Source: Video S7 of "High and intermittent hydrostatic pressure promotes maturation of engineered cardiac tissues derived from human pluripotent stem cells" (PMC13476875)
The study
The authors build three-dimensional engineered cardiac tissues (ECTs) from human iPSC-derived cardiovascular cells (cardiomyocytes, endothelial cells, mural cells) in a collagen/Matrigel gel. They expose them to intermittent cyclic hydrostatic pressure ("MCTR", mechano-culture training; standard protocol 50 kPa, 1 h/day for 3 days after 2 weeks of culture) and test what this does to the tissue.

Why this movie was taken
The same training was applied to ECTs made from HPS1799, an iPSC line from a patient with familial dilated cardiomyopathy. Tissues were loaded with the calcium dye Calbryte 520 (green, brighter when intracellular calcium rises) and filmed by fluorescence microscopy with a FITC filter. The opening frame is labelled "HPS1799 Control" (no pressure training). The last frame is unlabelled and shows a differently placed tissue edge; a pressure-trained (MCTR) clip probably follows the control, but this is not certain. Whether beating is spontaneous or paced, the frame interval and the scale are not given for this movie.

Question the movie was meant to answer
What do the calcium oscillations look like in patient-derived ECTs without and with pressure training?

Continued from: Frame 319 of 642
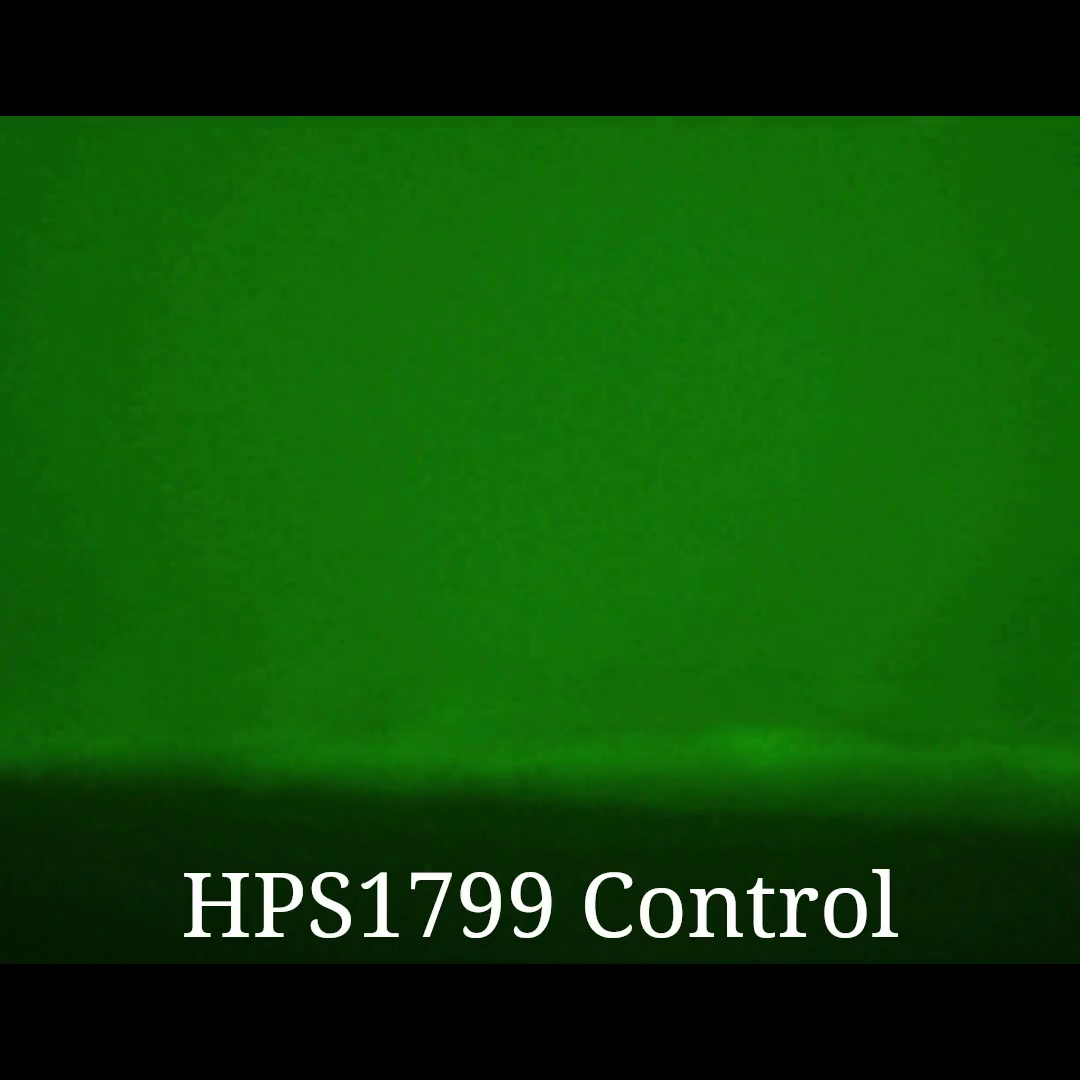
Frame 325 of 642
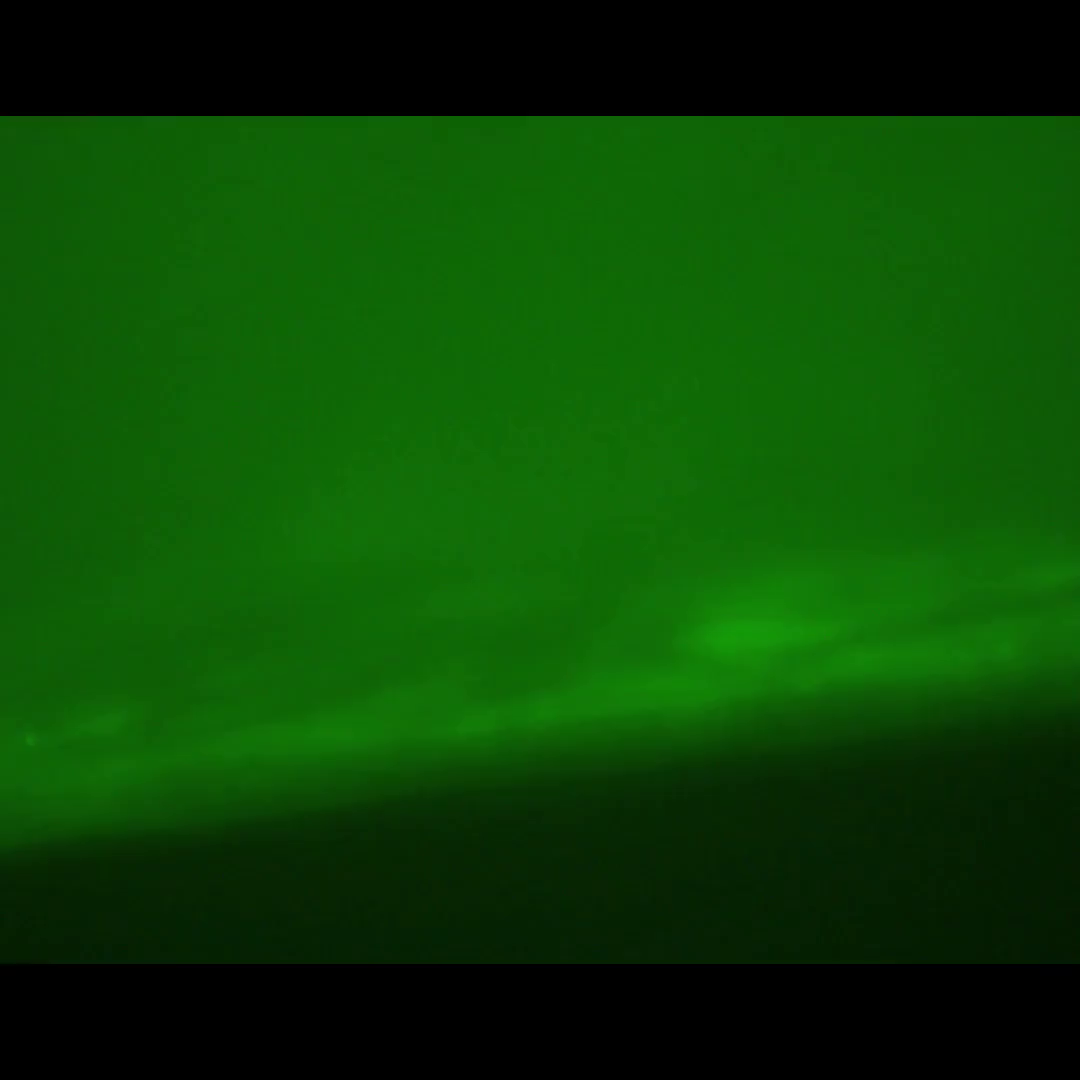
The untrained tissue is last seen at frame 323, its picture held still since 319 with the marginal myocytes dim and near the bath, so they are between beats. By 325 the record has cut to another tissue, or another field, probably the pressure-trained one, though nothing labels it. The changed edge and brightness are therefore not a response of the control cells.

In this new field, a cluster rich in Calbryte 520 signal sits slightly inside the margin, and bright strands run along the free edge. These may be bundles of myocytes aligned by tension, as in other engineered muscle, but the dye also loads non-myocytes and better focus could reveal the same texture. The strands alone do not show that training organised the tissue.

The beat phase cannot be read from a picture that has only just appeared. Brightness cannot be compared across clips, since loading, thickness and exposure may differ. If training improved calcium cycling, it should appear in transient size, timing, or how many cells take part.

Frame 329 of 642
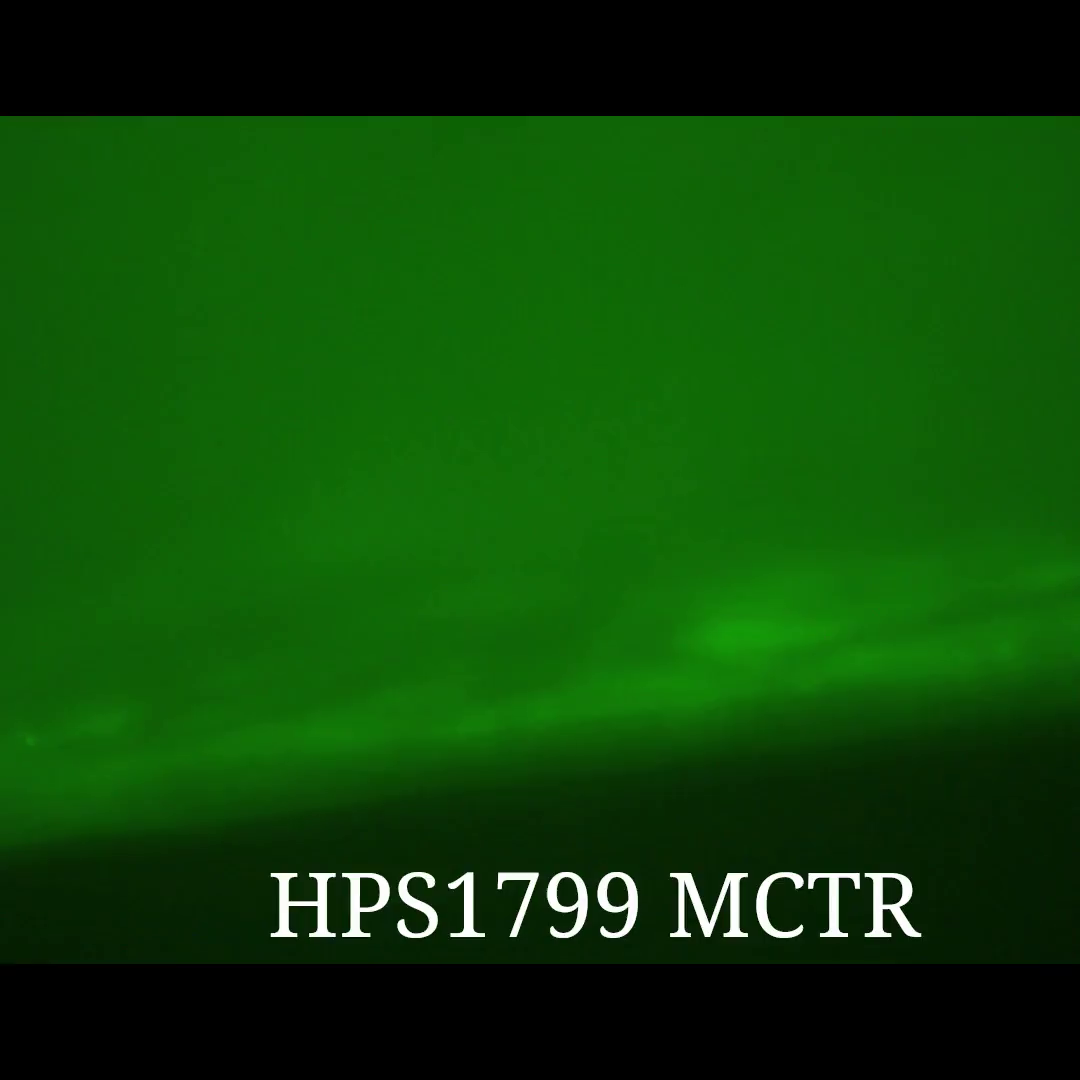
This tissue is the pressure-trained one: the label now reads HPS1799 MCTR, which settles the identity I could only guess at frame 325. The myocytes here come from the same patient line as the control, so any difference in calcium cycling would bear on training, though one field per condition cannot separate it from tissue-to-tissue variation.

Over frames 325 to 329 neither the cluster's Calbryte 520 signal nor the free edge changes, but the opening picture appears to be held still here, as it was at the start of the control clip, so this says nothing about the beat. The bright cluster may be caught with calcium high, or it may simply be the resting pattern of dye and tissue density; only the coming rise or fall can tell. The quiet stretch suggests neither a slower rhythm nor weaker release.

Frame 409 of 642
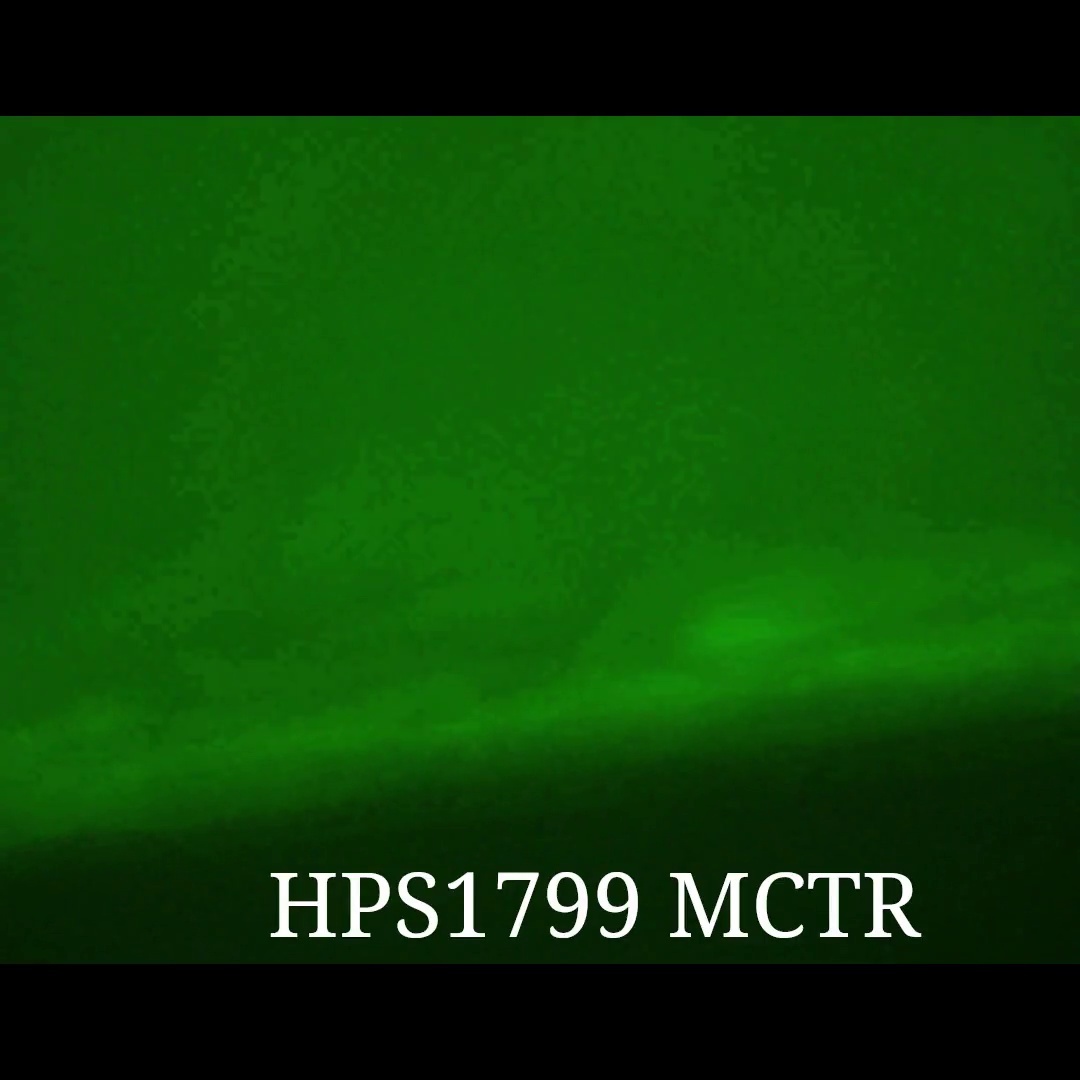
The trained tissue is beating: its myocytes alternate between calcium release with shortening and calcium removal with relaxation. Calbryte 520 in the cluster is high at 329, 357, 381 and 409, when cluster and free edge are drawn inward, and low at 343, 369 and 397, when both lie nearer the bath. The picture held at 325 to 329 was therefore a calcium-high, contracted phase, and the signal falls from it by about 335.

New releases begin near 348, 376 and 399, each rising within about two to four frames. Spacing is about 28 and then 23 frames, so the repeat is roughly 26 frames. It seems longer than the control's roughly 20, yet unknown pacing and playback rate prevent attributing that to training.

The marginal strands and the nearby interior brighten with the cluster, by about 5 to 8%, well beyond the 1 to 2% seen beside the control's cluster. More myocytes may take part here, although scattered light, tissue sliding inward or movement in depth could contribute. The similar peaks show no rundown.

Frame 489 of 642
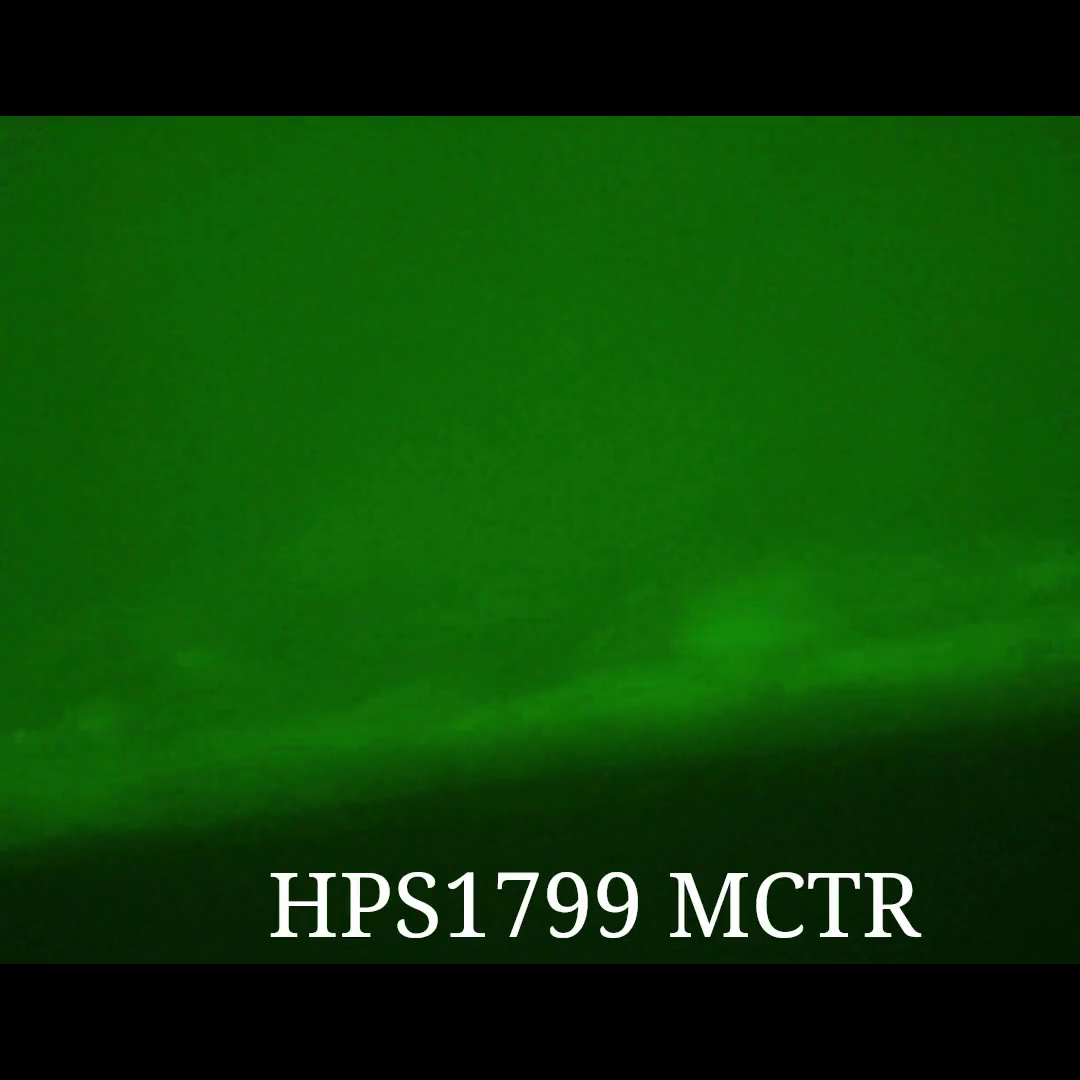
The trained tissue keeps a steady beat, with its myocytes releasing calcium and shortening, then clearing it and relaxing. Releases begin near 426, 452 and 478. Counted from 348, that makes five cycles averaging 26 frames each, so timing is fairly regular. A stable pacemaker region or external pacing would both explain this.

Peaks stay similar, so calcium stores are probably being refilled by SERCA each beat, with no rundown. Calbryte 520 in the cluster is just starting to rise at 477, and at 489 it has begun to fall while the edge is still drawn inward, as expected if cross-bridge force outlives the calcium peak. These are different moments of the beat, not a weaker transient.

The strands and the tissue just inside them brighten and dim with the cluster again, so the area that cycles is wider than the cluster itself, unless scattered light and movement mimic it. The deeper interior changes by only a few percent, and in steps that compression could distort, so its share is uncertain.

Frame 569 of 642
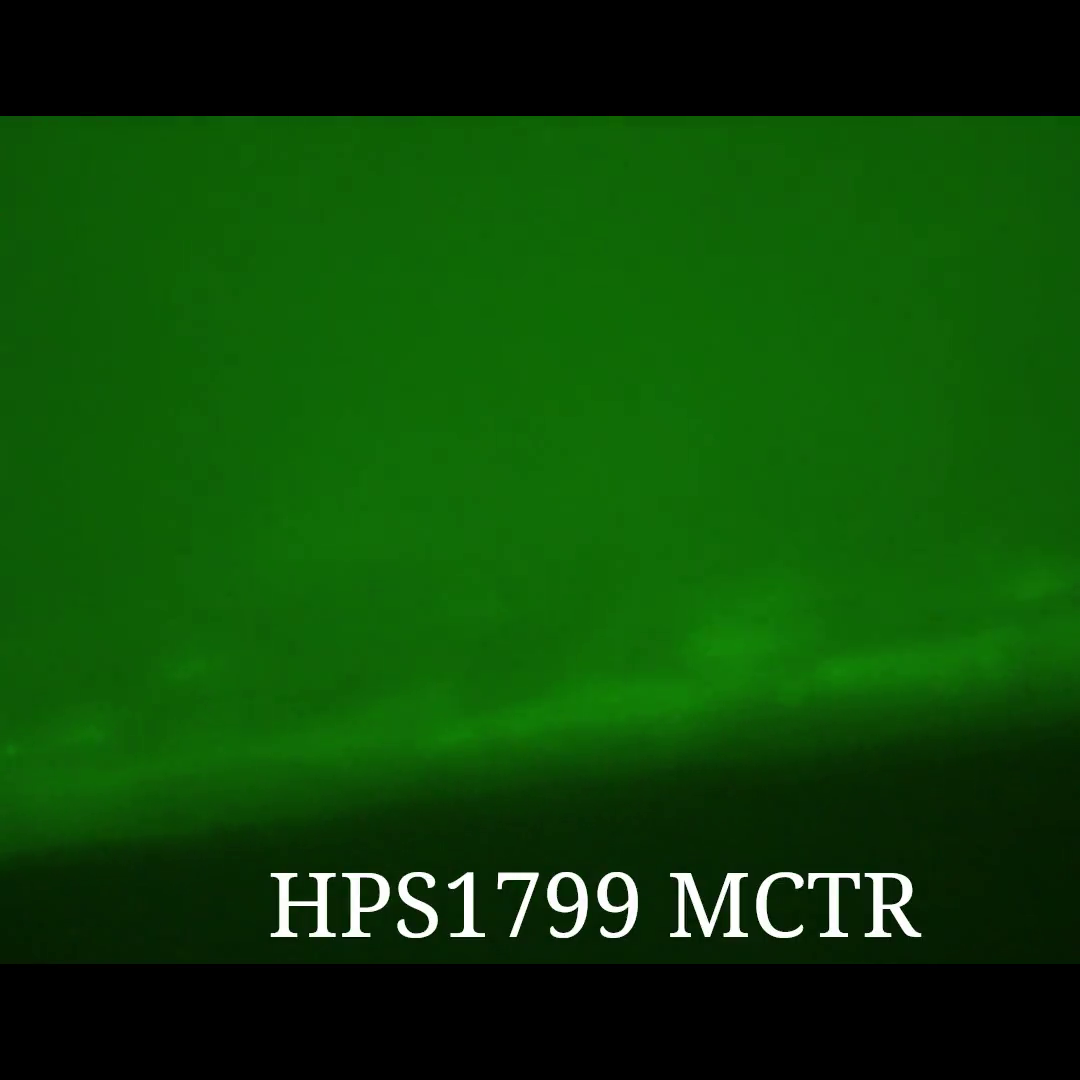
The trained myocytes still release calcium, shorten and relax, with releases near 503, 528 and 554, about 25 to 26 frames apart, so the beat remains regular.

The last beat can be followed in order. At 553 the cluster is dim and nearest the bath. By 555 its Calbryte 520 signal has risen nearly to its peak while the cluster still lies well outward. By 563 it is still bright and fully drawn inward, as cross-bridges build force on calcium already high. By 569 the signal has fallen well below half while the cluster remains partly retracted, as expected when SERCA and sodium-calcium exchange lower calcium before force has fully decayed. The beat begun near 528 repeats the order: bright and outward at 529, dimming but pulled inward at 541.

The strong, similar peaks argue against calcium-release rundown, although focus may add brightness. The interior also brightens by several percent between 553 and 563 and dims at the next low phase less fully. It may therefore cycle weakly too, though scattered light and uneven picture updates keep this uncertain.

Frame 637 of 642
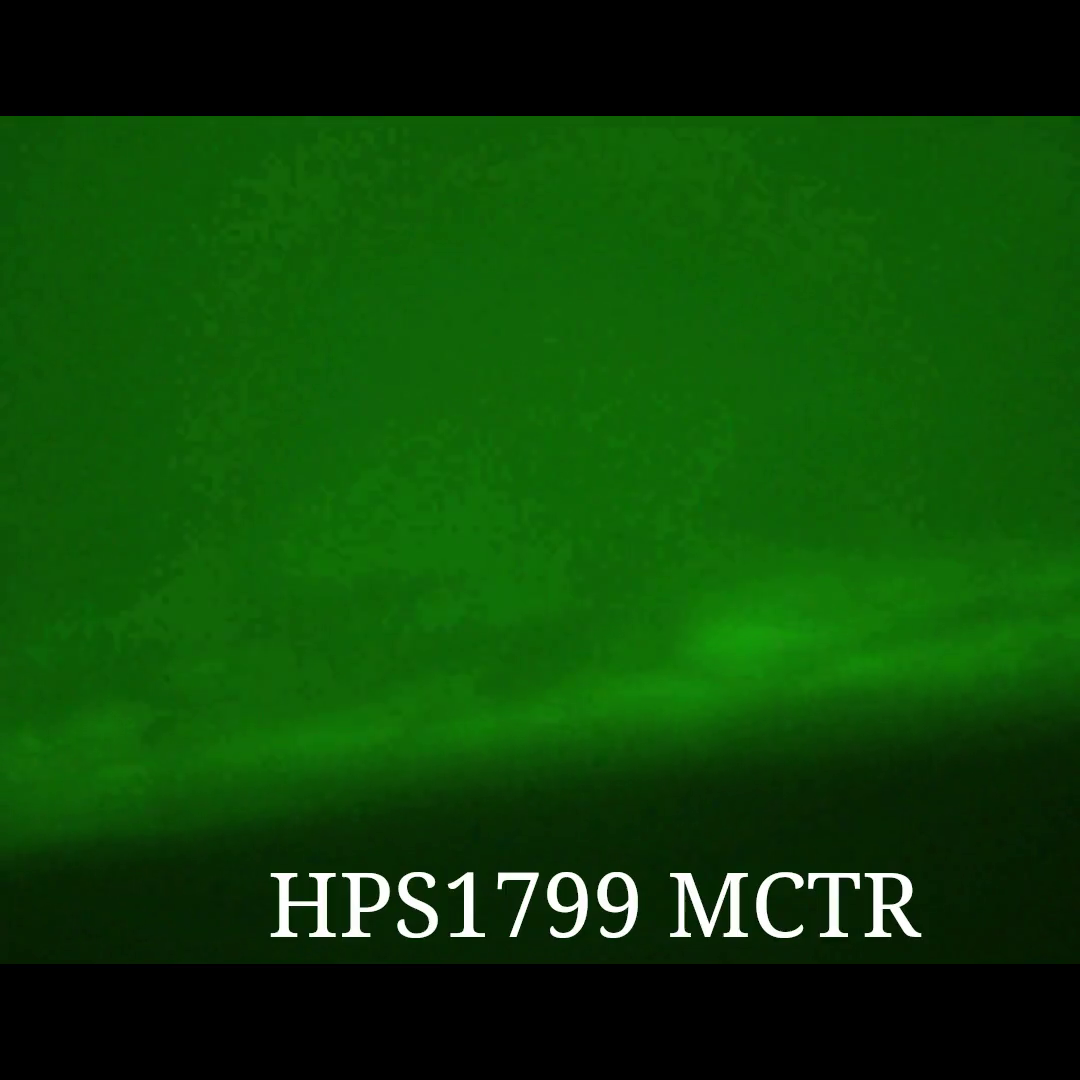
The trained myocytes pass through three more calcium releases, and one beat can now be followed in order. At 580 the cluster's Calbryte 520 signal is high while it still lies near the bath. By 592 the signal has fallen with the cluster drawn inward, and at 603 it is dim and outward again. Assuming a period of about 26 frames, these belong to a single beat, strengthening the order I had pieced together across beats: calcium rises, cross-bridges shorten the tissue, and force outlasts the falling calcium. The next release is bright and contracted by 614, largely recovered by 626, and followed by another at 637.

This spacing fits roughly 26 frames, though small beat-to-beat differences remain possible. Peaks stay similar, so SERCA probably keeps refilling the stores. Mottling in the deep interior at 637 looks like compression, not calcium release.

Both tissues therefore couple calcium to contraction. The trained one seems slower than the control's roughly 20 frames, but unknown pacing and frame timing leave a training effect unproven.

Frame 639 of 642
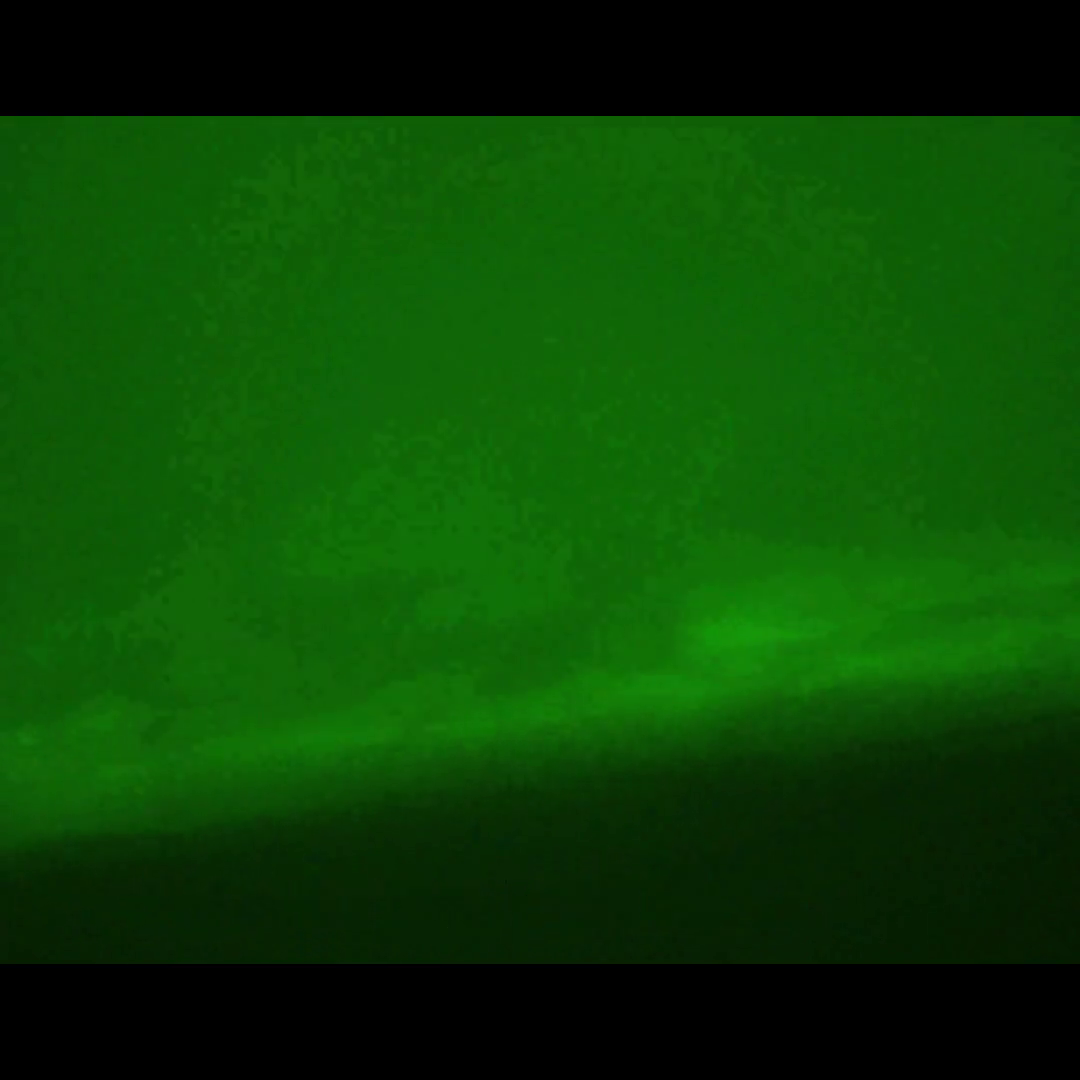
The trained myocytes are still in the calcium-high phase of the beat seen at 637 and are probably still shortening. Over these two frames the cluster's Calbryte 520 signal stays high with no clear fall, while the cluster and the marginal strands beside it shift slightly inward. That is the direction expected if calcium-bound troponin is still letting cross-bridges build force before SERCA and sodium-calcium exchange bring calcium down. The step is small, so it supports this order without proving it.

The strands look crisper, which probably reflects focus or video compression rather than more myocytes joining in. The mottling in the deep interior persists almost unchanged, so it still gives no evidence of calcium release there.

The label has gone, but the same cluster, strands and edge show that this is still the MCTR tissue. Two frames within one beat add nothing about its period or a training effect.

